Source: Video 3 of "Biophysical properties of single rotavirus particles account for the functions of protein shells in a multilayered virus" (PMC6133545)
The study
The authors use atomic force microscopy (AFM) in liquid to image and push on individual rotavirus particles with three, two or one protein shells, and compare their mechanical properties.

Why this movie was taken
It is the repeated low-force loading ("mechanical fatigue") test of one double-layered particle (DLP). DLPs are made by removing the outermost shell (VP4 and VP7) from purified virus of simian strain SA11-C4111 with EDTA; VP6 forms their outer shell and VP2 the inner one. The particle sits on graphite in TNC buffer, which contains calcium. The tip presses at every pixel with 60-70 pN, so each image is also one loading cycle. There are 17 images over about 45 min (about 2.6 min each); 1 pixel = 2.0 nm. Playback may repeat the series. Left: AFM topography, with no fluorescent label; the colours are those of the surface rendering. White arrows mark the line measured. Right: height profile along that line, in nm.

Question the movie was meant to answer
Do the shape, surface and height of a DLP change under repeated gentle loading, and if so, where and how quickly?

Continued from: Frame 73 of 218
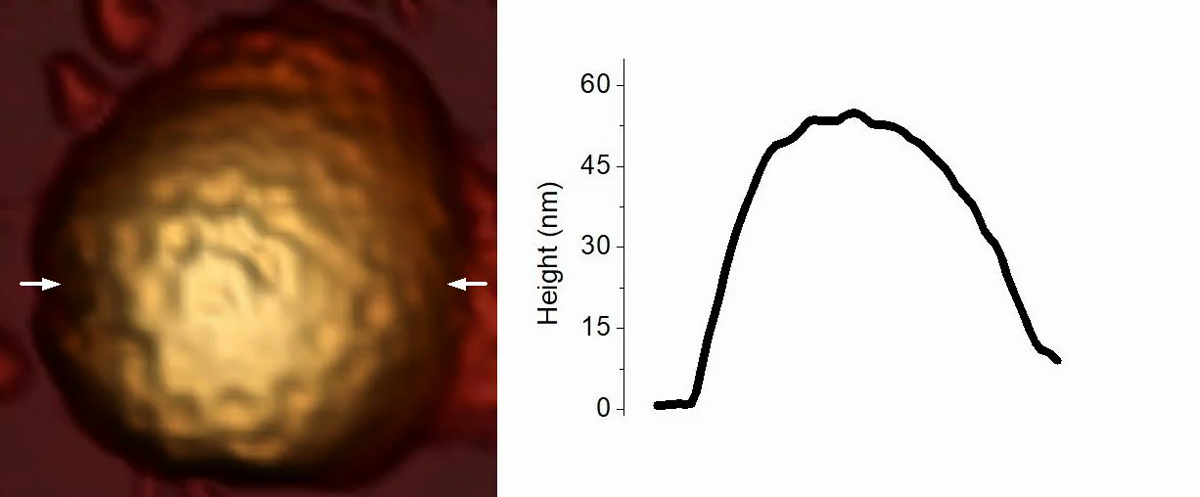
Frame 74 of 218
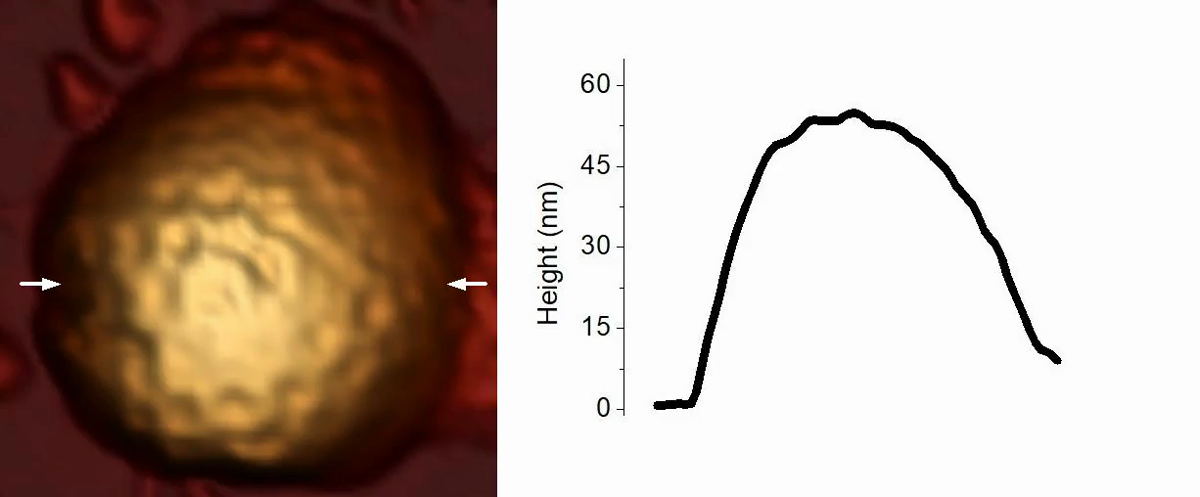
The DLP shows no change here: its VP6 coat is still the closed starting dome, with the same knobs and pits, the same curved groove at the crown and the same profile peaking near 55 nm. With about four movie frames per AFM image, this is the same opening scan held on display, so the particle has not been through another loading cycle. The stillness therefore says nothing about how well VP6 resists the tip, and the first measurable damage remains the loss along one flank and the crown opening in the next image of the series.

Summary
A rotavirus DLP houses its RNA genome in a thin VP2 shell covered by a porous lattice of VP6 trimers. From other work, transcription by the DLP requires both layers. Here repeated 60-70 pN contact was accompanied by their loss, mostly from outside in.

The particle began closed and about 55 nm high. By the second image (about 3 min) VP6 had given way along one flank and margin, by roughly a trimer's height, and had begun to open at the crown. By the third (about 5 min) that flank was stripped, and by the fourth (about 8 min) a broad region exposed a smooth layer at 42-43 nm, probably VP2. VP6 then retreated from its free edges, leaving a small crown cap by about 21 min. That cap detached by about 29 min, with some VP6 probably remaining on the far flank.

From about 23 min, before the cap left, a lump and hollow marked the flank stripped first. A cleft opened there by about 34 min and became a deep notch by 36 min, while the inner layer kept its 42-43 nm summit. It was broadly breached by about 39 min and had collapsed into debris by the last image, at just over 40 min. The series then restarted.

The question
Yes: shape, surface and height all changed. Damage began within one cycle on one flank and at the crown (frames 1 to 5). VP6 loss became clear by frames 9-13, spread along broken edges through frame 35, and removed the crown cap by frame 48. The inner shell may have dented from frame 39; it was cleft at frame 56 and failed at frames 60-69. Height fell in stages: 55 nm, a plateau at 42-43 nm, then a 33 nm profile peak at the end, partly through drift.

The movie answers clearly where and how quickly this DLP changed, but only partly why. Layer identities are inferred from height, and one particle without an unloaded control cannot separate fatigue from spontaneous weakening. In similar work on adenovirus, neighbouring unscanned capsids stayed intact (PMC3595926).

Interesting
1. VP6 first broke at two places: a flank and margin with no obvious defect, and the crown close to an existing groove. Lattice defects may help set a DLP's lifetime, although tip pressure is most direct at the crown and sideways pushing is likely on the flank. Confidence is low. Map initial defects on many DLPs, vary the scan direction, and test whether either predicts the first loss.

2. The VP6 cap kept its height for about two cycles while its surroundings were trimmed, then vanished. This suggests cooperative release once lateral support falls below a threshold. Confidence is moderate, since 2.6 min sampling hides the steps. Use high-speed AFM, vary the scan direction, and compare VP6 mutants with weakened trimer-trimer contacts.

3. Bare inner shell survived roughly ten cycles before a cleft opened, at a hollow seen before the cap was lost and on the side bare for longest. Accumulated damage therefore explains the site at least as well as sudden loss of bracing. Yet the study's single-layered particle, at the same force, was 53 nm high at first, caved in by its fourth image and fell to 33 nm in its fifth, so VP6 remaining elsewhere may have protected this shell. Confidence is low for bracing and for RNA release, with one particle of each kind. Repeat both with matched cycles, vary the delay before loading, and test the spill with RNase or an RNA dye.

